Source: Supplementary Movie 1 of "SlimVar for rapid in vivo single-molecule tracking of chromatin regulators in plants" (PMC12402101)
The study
The authors develop SlimVar, a fast widefield fluorescence method using a narrow, steeply tilted laser beam, to image fluorescently tagged proteins inside nuclei of living Arabidopsis thaliana root tips. They apply it to VIN3 and VRN5, accessory proteins of the Polycomb complex PRC2 needed for cold-induced silencing of the FLC gene.

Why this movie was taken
It is an example acquisition of a single nucleus in an epidermal cell about 10 µm deep, from a plant not exposed to cold (non-vernalised). The line carries VRN5-YFP in a vrn5-8 mutant background; the grey signal is YFP fluorescence. Left: raw data. Right: the same data corrected for photobleaching and Gaussian smoothed by 1 pixel width. The intense excitation bleaches YFP during the recording, so brightness on the right should not be compared directly over time. Frame duration 2 ms; the stated 25 fps appears to be playback speed. No clock is printed. Scale bar stated as 1 µm.

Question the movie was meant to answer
How is VRN5-YFP signal distributed within the nucleus, and how does that distribution behave from frame to frame at millisecond sampling?

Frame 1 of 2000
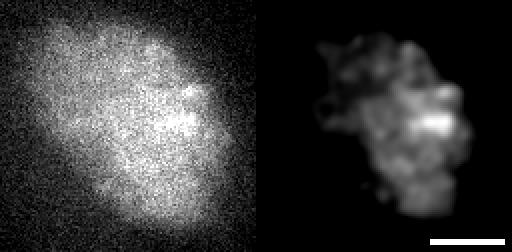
VRN5 is an accessory protein of PRC2, the complex that methylates histone H3 on lysine 27 to keep genes silent. In other work it binds several PRC2 subunits directly and occupies roughly two thousand genes even before cold (PMC7615239). Its VEL domain links it to VIN3, but self-assembles only weakly, and VRN5 still forms assemblies without it (PMC7618248). During cold, the induced partner VIN3 helps nucleate silencing at FLC. This plant has had no cold, so VIN3 should be scarce and FLC still active, and the movie probes VRN5's baseline behaviour. VRN5-YFP replaces the missing protein in the vrn5-8 mutant. Frames of 2 ms are short enough to catch small assemblies before diffusion blurs them.

At the start, before most bleaching, VRN5 occupies most of this epidermal nucleus as a dense, uneven pool, with much less signal in the surrounding cytoplasm. It is concentrated near one nuclear edge in an elongated patch about half a micrometre long, with a smaller spot beside it. The patch is wider than a single diffraction-limited spot, so it probably holds many molecules, perhaps several neighbouring assemblies or a VRN5-rich chromatin domain. One frame cannot separate stable binding from transient crowding, nor identify the patch as FLC, one VRN5 target among many. Elsewhere, molecules overlap too densely to resolve individually.

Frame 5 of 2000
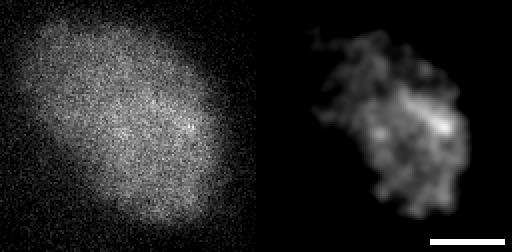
VRN5 stays enriched near the same nuclear edge, but the fluorescent molecules marking that region are already arranged differently after about 8 ms. The compact patch now reads as a slanting band roughly 0.8 µm long, its brightest end close to the original site, while the small neighbouring spot is no longer distinct. A weaker focus stands out across the nucleus, though one frame cannot show whether it is an assembly or chance overlap.

Chromatin usually moves only tens of nanometres in this time, so a chromatin domain is unlikely to have reshaped itself. A protein diffusing at 1 µm²/s would cover about 0.2 µm, so mobile VRN5 could account for part of the change, as could YFP bleaching, blinking and photon noise. The sharp fall in raw signal across the nucleus is probably YFP bleaching or entering dark states, since protein loss would be far slower. A local VRN5-rich region is thus supported, but not a fixed compact assembly.

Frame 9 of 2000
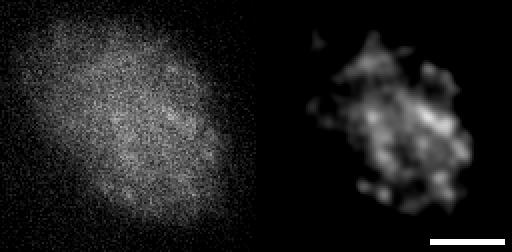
VRN5 keeps its local enrichment near the same nuclear edge for a third sampled moment, about 16 ms from the start. The slanting band now has two maxima: one lies where the previous peak was, and the other, now brighter, lies about 0.25 µm along the band. This fits several neighbouring clusters or crowded molecules in one VRN5-rich territory, with the fluorescent fraction changing, better than a single travelling assembly. Persistence does not yet prove binding, because a freely diffusing pool at 1 µm²/s would take tens of milliseconds to leave a region this size.

Across the nucleus, the VRN5 pool breaks into more separate foci. Bleaching probably thins the overlap between molecules, though photon noise amplified by the correction could also create spots. A focus opposite the band lies about 0.2 µm from the earlier one, within reach of a mobile assembly, but it could equally be a different one.

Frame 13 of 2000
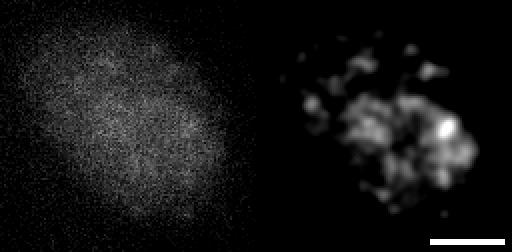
VRN5 now shows what may be a compact, slow-moving assembly within its enriched territory. Of the band's two maxima, the one nearer the nuclear edge remains as a single dominant focus within about 0.06 µm of its place 8 ms ago, while the inner one, about 0.3 µm away, has faded. The focus is about 0.25-0.3 µm wide, close to the diffraction limit, so it could be one VRN5 cluster, perhaps held at chromatin through its partner PRC2. This softens my earlier doubt about a compact assembly, though longer tracking is needed.

Several weaker foci at the nuclear periphery also recur near their former positions, whereas free molecules moving at 1 µm²/s would typically shift about 0.2 µm. Some of these matches may be chance. The inner peak probably lost its fluorescent molecules by bleaching, blinking or diffusion. Raw signal has fallen further across the nucleus, probably by photobleaching, so the gaps opening between foci do not show VRN5 leaving or mark the nucleolus.

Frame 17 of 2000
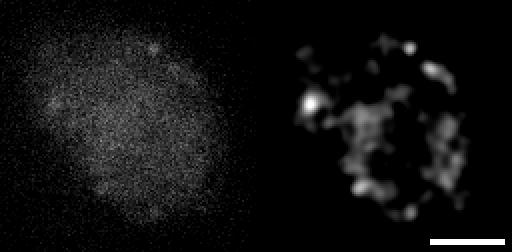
VRN5 now looks like two populations: a diffuse nuclear pool, and a few compact assemblies that hold their positions near the nuclear edge. Two peripheral foci, one of them now the brightest in the nucleus, lie within about 0.05 µm of earlier weaker foci and also stand out in the raw signal. A third, with a new curved tail, keeps its peak equally close. If these movie frames track real 2 ms exposures, that is well short of the roughly 0.2 µm expected of free molecules, so slow assemblies, probably chromatin-associated, become more plausible. Their prominence partly reflects fading of the surrounding pool.

The earlier dominant focus has dropped to a weak patch at the same site, so I was too quick to favour a stable assembly there. Bleaching, blinking or dispersal of briefly crowded molecules could explain this. VRN5 still fills the nuclear interior in the raw signal, so the widening dark centre is not depletion.

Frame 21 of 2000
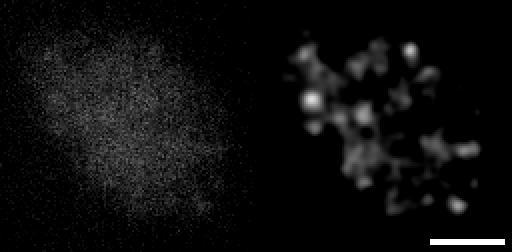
VRN5 keeps behaving as two populations: the two compact peripheral foci singled out 8 ms ago hold their places, while most of the pattern between them rearranges. Each lies within about 0.05 µm of its former peak. As a rough estimate, that means an apparent diffusion of no more than about 0.1 µm²/s, and localisation error could account for much of the shift. Slow assemblies, probably tethered to chromatin, therefore gain support, though two more matching positions do not prove binding.

The third focus also remains, but dimmer and without its curved tail, so the tail was probably passing molecules or noise rather than an extended VRN5 structure. New foci appear along the opposite edge, one also faintly visible in the raw signal, and the interior pool regroups. Diffusing molecules entering focus, YFP blinking or chance overlap explain this better than assembly of new clusters in 8 ms. The raw signal still fills the nucleus, so dark gaps are not VRN5-free compartments.

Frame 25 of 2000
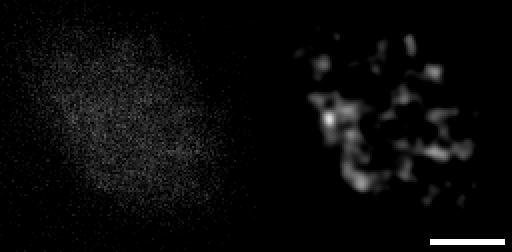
VRN5's brightest foci turn over again, and this weakens the case for slow, chromatin-held assemblies. The dominant focus of 8 ms ago leaves only a faint patch near its site, and the brightest point now lies about 0.34 µm away, inward along the same nuclear edge. If one particle made that move, it would need to diffuse at roughly 3-4 µm²/s, plausible for soluble VRN5 but far too fast for a chromatin-tethered cluster. More likely, these are different molecules. I therefore leaned too far toward tethering: position-holding for 8 ms could be chance, or brief retention ended by diffusion, bleaching or blinking.

Another bright peripheral focus fades to a weak streak within about 0.1 µm of its peak, while a few weaker foci recur within 0.05-0.1 µm, so a slow minority remains possible. As YFP bleaches, fewer emitters and photons shape each pattern. VRN5's broad nuclear pool persists, dimmer, in the raw signal.

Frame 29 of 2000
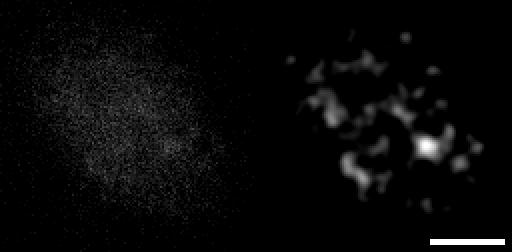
VRN5 now shows its clearest candidate so far for a compact, multi-molecule assembly. A single focus about 0.3 µm wide, close to the diffraction limit, far outshines every other spot, and the raw signal has a matching local excess, so the bleaching correction did not create it. It lies about 0.15 µm from an elongated, weaker patch seen 8 ms earlier. If the two are one particle, this step implies an apparent diffusion of roughly 0.7 µm²/s, too fast for firm chromatin tethering but reasonable for a mobile VRN5 cluster. It more likely drifted into focus, or briefly gathered several molecules, than assembled anew in 8 ms.

Elsewhere, the previous brightest focus dims but holds its position within about 0.05 µm, and a two-lobed band along the same nuclear edge stays within about 0.06 µm. My last note therefore discounted slow VRN5 too strongly, although tethering remains unproven. The diffuse VRN5 pool still fills the nucleus.

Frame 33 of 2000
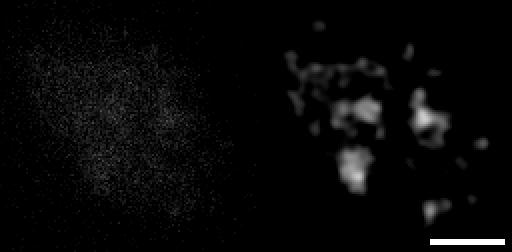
VRN5's brightest assembly does not persist at its site. Only the faint edge of a loop remains there, and the strongest signal on that side now lies about 0.4 µm away. A single particle covering that in a nominal 8 ms would need to diffuse at nearly 5 µm²/s, too fast for a chromatin-held cluster, so different molecules probably mark the new peak. My "clearest candidate" for an assembly was therefore at most brief. The loop is probably neighbouring molecules or noise, not a VRN5 structure.

By contrast, VRN5 stays enriched where the two-lobed band was: the band has filled into a broad patch, its peak within about 0.1 µm of the former lobe. A weak interior focus has also strengthened nearly in place. Both have diffuse raw excesses, supporting recurrent VRN5-rich territories with exchanging or blinking molecules. The exposures compared here are 8 ms apart and each differs from the last, so the path a molecule takes between them is unseen and all my diffusion estimates stay provisional.

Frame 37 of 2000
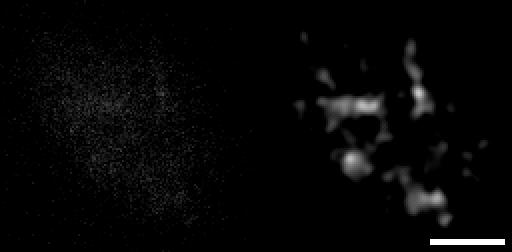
VRN5 keeps two territories enriched, one interior and one by the nuclear edge, while the molecules marking them largely turn over. The interior peak lies about 0.15 µm from its previous place, and a weaker lobe beside it has merged with it into a band about 0.6-0.8 µm long. The raw signal is also denser there, so several VRN5 molecules at or near chromatin are possible. A shift of this size would imply roughly 0.7 µm²/s if one particle moved, so mobile VRN5 fits as well as slow VRN5. The band's straight outline is more likely overlapping emitters than a filament.

The broad VRN5 patch near the nuclear edge narrows to a rounded focus about 0.25 µm wide. Its peak lies about 0.25 µm away but within the old patch, so bleaching, blinking or diffusion inside one territory explains this better than cluster condensation. On the opposite side, the loop is gone and the peak lies about 0.35 µm away, supporting its reading as transient. Another peripheral patch strengthens, with a faint raw excess, probably from mobile molecules arriving or chance overlap.

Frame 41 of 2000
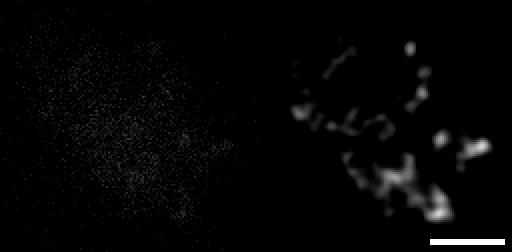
VRN5's interior territory loses its enrichment, so any retention there was brief. Only faint threads remain near the band, and the rounded focus by the nuclear edge has also gone. A branched patch now lies about 0.6 µm from that focus, too far for one chromatin-held cluster in a nominal 8 ms. Different molecules drifting into view, plus YFP blinking and bleaching, explain this better than clusters dissolving and reforming.

Three sites do recur. One peripheral focus stays within about 0.05 µm, the brightest focus of 8 ms ago returns, dimmer, within about 0.07 µm, and another patch keeps a lobe in place while its peak shifts about 0.2 µm. These remain possible slow VRN5, though chance matches are expected among so many spots. Two bright foci appear toward the flank of the nucleus, both with raw excesses, so they are probably real emitters. The outermost sits at or just beyond the dense nuclear signal, and could be nuclear or cytoplasmic VRN5.

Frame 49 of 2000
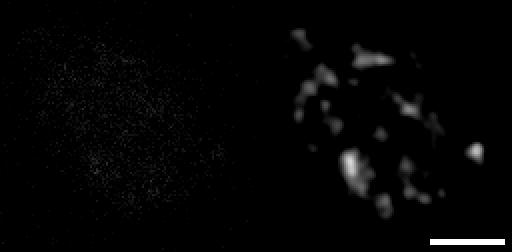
VRN5 becomes locally enriched at one nuclear edge while most of the other bright sites lose their signal. A faint thread there strengthens to a hook, then to a patch about 0.6 µm long and the brightest in the nucleus. A matching raw excess argues that real emitters gathered there. The patch is too wide for a single compact cluster, so it is probably several molecules passing through or briefly held in a VRN5-rich region. Cluster assembly is possible but unproven.

The branched patch and two peripheral foci hold their places early in the interval, then vanish or give way to signals over 0.2 µm away. VRN5 may therefore be retained for a few milliseconds, though bleaching, blinking or loss of focus could also end these signals. The outermost focus lies within about 0.07 µm of its earlier place and has a raw excess, but it dimmed in between. That fits one slow, blinking emitter or successive molecules, so its compartment remains unresolved.

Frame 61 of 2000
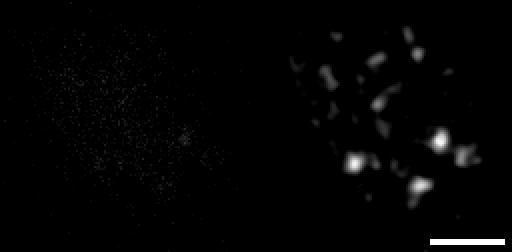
VRN5 keeps one site at the nuclear edge enriched while molecules around it turn over. The broad patch there first resolves into two foci about 0.35 µm apart, supporting its reading as several neighbouring clusters or molecules. It then dims to an arch before a compact focus returns within about 0.07 µm of the original peak. Over a nominal 24 ms, this fits slow, possibly chromatin-held VRN5 that blinks, but successive molecules visiting one retaining region could look the same.

An interior focus with a clear raw excess appears and disperses within a few frames, as expected of mobile molecules crossing the focal plane. Another compact focus, with the strongest raw excess, then appears about 0.4-0.5 µm from plausible precursors seen 8 ms earlier, implying roughly 5-8 µm²/s if it moved. A soluble molecule or a new arrival is therefore likelier than a tethered cluster. The outermost signal splits into several spots before regrouping, so a single slow emitter, which I had allowed, now looks less likely.

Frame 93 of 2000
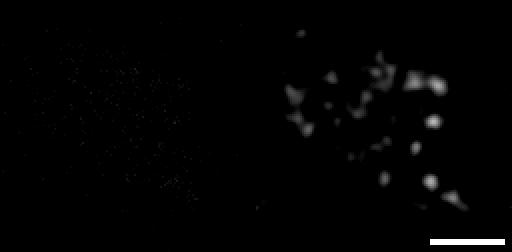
VRN5 now gives the strongest evidence so far for a slow, probably chromatin-associated assembly. A compact interior focus, about 0.2 µm wide, stays within roughly 0.07 µm of its starting place across five sampled moments spanning a nominal 42 ms, while the pattern around it rearranges. A free molecule at 1 µm²/s would typically move about 0.4 µm in that time. The focus is then gone within about 12 ms, which fits bleaching of its last few YFPs, blinking, unbinding or loss of focus. Successive molecules visiting one retaining site remain possible.

VRN5 also keeps recurring in two neighbouring patches by one nuclear edge, though their shapes change and peaks shift by 0.1-0.2 µm, suggesting looser retention. The three bright foci of the last note disperse early, so the edge site I thought might hold slow VRN5 loses support. New foci along the opposite edge, one with a faint raw excess, are probably mobile arrivals.

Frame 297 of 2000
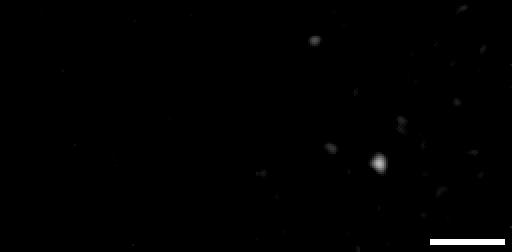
A minority of VRN5 stays put while photobleaching thins out the rest. The nuclear haze was already below 1% of its starting level, so the bulk had bleached before this interval. Over a nominal 408 ms the remaining foci fall from about ten per exposure to about four. Protein loss or chromatin release would not be expected this fast, so dark regions probably still contain bleached VRN5-YFP.

One interior focus recurs within 0.1 µm in nearly every exposure examined for about 130 ms, while its surroundings rearrange. A second interior site, about 1.1 µm from it, is occupied just as steadily for about 50 ms, flickers on and off to the end of the first 180 ms, and reappears later. A free molecule at 1 µm²/s would typically move about 0.7 µm in 130 ms, and foci scattered at random would not revisit one place so often, so chromatin retention is likely. Blinking YFPs on one assembly, or successive molecules binding one site, both fit. Weaker sites recur only twice, 70 ms apart, and may be chance.

The two patches I thought loosely retained do not persist. The final bright focus was already there 8 ms earlier within 0.07 µm, so it is probably real VRN5-YFP, though its molecule number is unknown.

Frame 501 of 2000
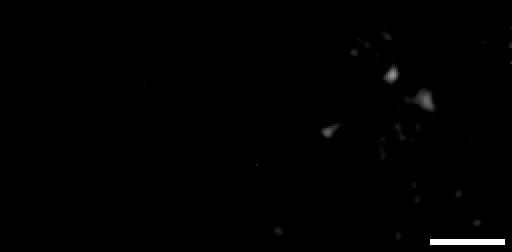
A minority of VRN5 now looks anchored. One focus at the nuclear edge is present in about two thirds of the exposures over roughly 300 ms, returning each time to the same place with a scatter of only about 0.02-0.03 µm. A free molecule at 1 µm²/s would typically move about 1 µm, whereas chromatin loci usually stay confined to around a tenth of a micrometre. With about three foci per exposure, chance would put one here only a few percent of the time, so this is stronger evidence for retention than any earlier track. It also goes dark for up to about 80 ms before returning, as blinking YFPs on one VRN5 assembly, or successive molecules binding one site, would. A fixed autofluorescent spot is unlikely, because the site is empty at the start and end of the interval.

A second, interior site recurs within about 0.1 µm through much of the last 190 ms. Other VRN5 signals are transient: the former bright focus is gone within 70 ms, and a broad patch appears only once. The edge focus is absent at the end, through unbinding, bleaching or blinking. Raw signal is almost invisible throughout, so molecule numbers remain unknown.

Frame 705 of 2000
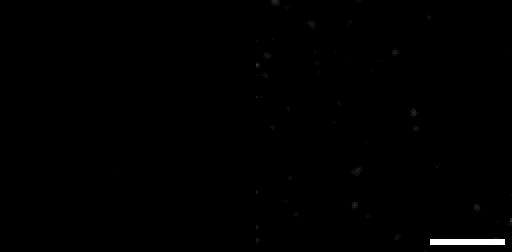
VRN5-YFP reports on ever fewer molecules, too few to show how most VRN5 behaves. Over a nominal 408 ms, the average number of clear foci falls to about one per exposure, and the interval ends with only dim specks scattered almost evenly, even at the image margins. These lack a raw counterpart, so many are probably amplified noise. Dark VRN5 presumably still occupies the nucleus.

The decline is not smooth. About 160 ms in, four or five compact foci light up within 8 ms, probably YFPs leaving a dark state or VRN5 coming into focus. Two of them hold within about 0.05 µm for three or four exposures, 16-24 ms, before fading, as briefly retained molecules would. Later a focus at the nuclear edge recurs four times within about 0.1 µm over roughly 110 ms, about 0.15 µm from where the anchored focus had been. One VRN5-retaining region there is plausible, but so few detections could still be chance.

The interior site I thought recurrent lasts only about 24 ms into this interval. No site matches the earlier 300 ms case, so anchoring gains modest support.

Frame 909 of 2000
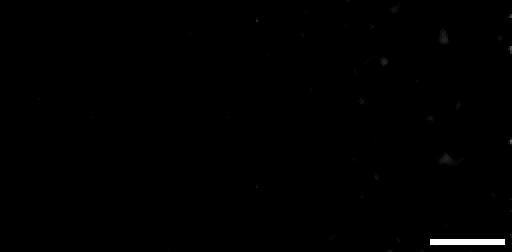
Rare VRN5-YFP emitters still light up in this largely bleached nucleus. After a dim start, compact foci about 0.15-0.25 µm wide appear one or two at a time and clearly outshine the surrounding specks. Foci this bright occur only within the nucleus, whereas the dim specks also lie outside it, so they are probably real molecules, either recovering from a YFP dark state or diffusing in from unilluminated regions. With no visible raw counterpart, they could be single molecules or small assemblies.

Most do not stay. Foci sampled 68 ms apart lie about 0.9 and 1.2 µm from each other, implying roughly 3-6 µm²/s if one particle moved, so different molecules appearing briefly are likelier. One interior site differs: a focus there flickers within about 0.07 µm through about 50 ms of consecutive exposures, then returns to the same place twice in the next 50 ms. A free molecule at 1 µm²/s would typically move about 0.6 µm in 90 ms, so brief chromatin retention of a blinking molecule, or repeated binding at one site, is plausible. A dimmer spot about 0.15 µm away at the end may be a chance match. Dark VRN5 probably remains unseen.

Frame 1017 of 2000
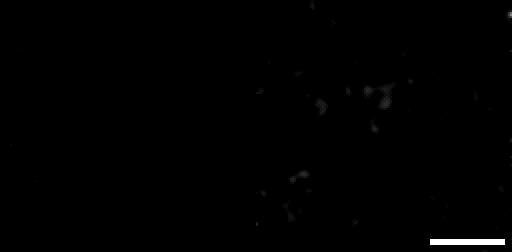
Rare VRN5-YFP emission interrupts an otherwise dim stretch and gives plausible glimpses of mobile particles. Early on, a focus at the nuclear edge appears in three successive exposures, shifting about 0.1-0.16 µm along the edge each time. If it is one particle, that implies roughly 0.6 µm²/s: too fast for firm chromatin tethering, slow enough for a VRN5 assembly or a molecule that binds only transiently. Another compact focus flashes across the nucleus about 10-15 ms later and is gone in the next exposure.

After some dimmer exposures, a focus about 0.2 µm wide shows at one site on and off for about 24 ms, staying within about 0.1 µm. Within the next 16 ms a comparably bright one lies about 0.3 µm away, where it stays within about 0.04 µm while fading over a further 16 ms. One particle released and caught again would look like this, but so would two molecules at two sites.

Each brightening probably reflects VRN5 moving into focus or YFP leaving a dark state, not growth of a cluster. By the end both foci are gone, and the nearest weak patches lie about 0.6 µm away, so dispersal, bleaching and blinking are all open. No raw counterpart is visible, so molecule number is unknown.

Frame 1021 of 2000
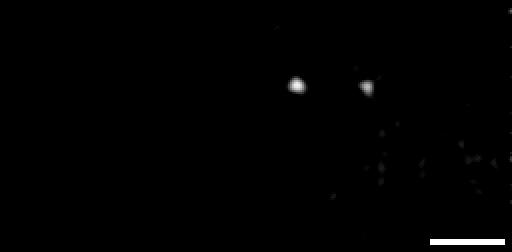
Two VRN5-YFP emitters switch on or come into focus within a nominal 8 ms, so a few molecules still report on VRN5 although most of the YFP is dark. Two compact foci about 0.2 µm wide, 0.9 µm apart, now far outshine the scattered specks, and their near diffraction-limited size suits single molecules or small assemblies.

One focus lies within about 0.06 µm of a weak patch seen 8 ms earlier, so it could be slow, perhaps chromatin-retained VRN5 whose YFPs have recovered from a dark state. With several weak patches nearby, a chance match is also possible. The brighter focus lies about 0.15 µm from only a barely visible speck and 0.4 µm from a clearer crescent. The former step would imply roughly 0.7 µm²/s and the latter nearly 6, so a mobile or newly fluorescent molecule is likelier than a tethered cluster. Assembly of new clusters in 8 ms is unlikely. Neither has a visible raw counterpart, so molecule number stays unknown.

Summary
VRN5 is a PRC2 accessory protein. In other work it binds PRC2 directly and occupies roughly two thousand genes before cold (PMC7615239), and its assemblies do not require its weakly self-assembling VEL domain (PMC7618248). Without cold, VIN3 should be scarce, so this is probably baseline VRN5 behaviour. At the start, VRN5 fills the nucleus unevenly, with an enriched patch near one edge. By a nominal 40 ms that patch is gone, and compact foci stand out from a fading pool. The nuclear haze falls to about 4% of its start within 80 ms and below 1% by about 190 ms, through bleaching rather than protein loss. Most foci move, fade or are replaced between exposures, but a minority hold their places: an interior one for about 130 ms (frames 113-177), one at the nuclear edge for about 300 ms (frames 329-481) and another interior one for about 220 ms (frames 405-513). Sparse foci keep flashing inside the nucleus at about 2 s (frame 1021) and beyond 3 s. I alternately over-read single foci as tethered or as mobile. Times assume 2 ms per frame, and events were followed every 8 ms.

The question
The movie answers partly. It shows clearly that VRN5 is distributed through the nucleus as a broad, uneven pool with local enrichment (frame 1), from which many near-diffraction-limited foci emerge as bleaching thins the overlap (frames 21-41). From frame to frame most foci are replaced. In frames 49-197, about 35% have a match within 0.1 µm after 8 ms, against about 9% expected by chance, and the excess shrinks to a few percent by 40 ms without spreading outward. Blinking and bleaching could end tracks that fast, so this is a minimum for retention. A mobile pool plus a slow, probably chromatin-associated fraction fits best. The movie does not establish binding, molecule number, cluster lifetime or identity with FLC, because blinking, repeated visits by different molecules and unseen motion between exposures allow other explanations.

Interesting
1. One edge site carries VRN5 signal within about 0.05 µm at frames 1, 17, 21, 33-45 and 85, flickering between, although the brightest starting patch vanishes. It may be a VRN5-retaining locus. Confidence is moderate. Track it with a labelled chromatin locus, and compare VRN5 mutants that cannot bind PRC2; removing VEL alone may not be informative.

2. Bright late foci (frames 709-1021) occur only within the nuclear outline, whereas dim specks are nearly as dense outside it. The bright foci are probably real VRN5-YFP recovering from dark states or arriving from unlit regions. Confidence is high that they are real, low about their source. Compare untagged plants, fixed nuclei and dark intervals before re-illumination.

3. The side richest in VRN5 at frame 1, about 1.2 times the other half, falls to 0.8 times by frame 21 and about 0.7 by frame 37, so the asymmetry reverses. Less mobile VRN5 might bleach without replacement, but uneven illumination could do the same. Confidence is low. Map the beam with free nuclear YFP, then measure local fluorescence recovery.

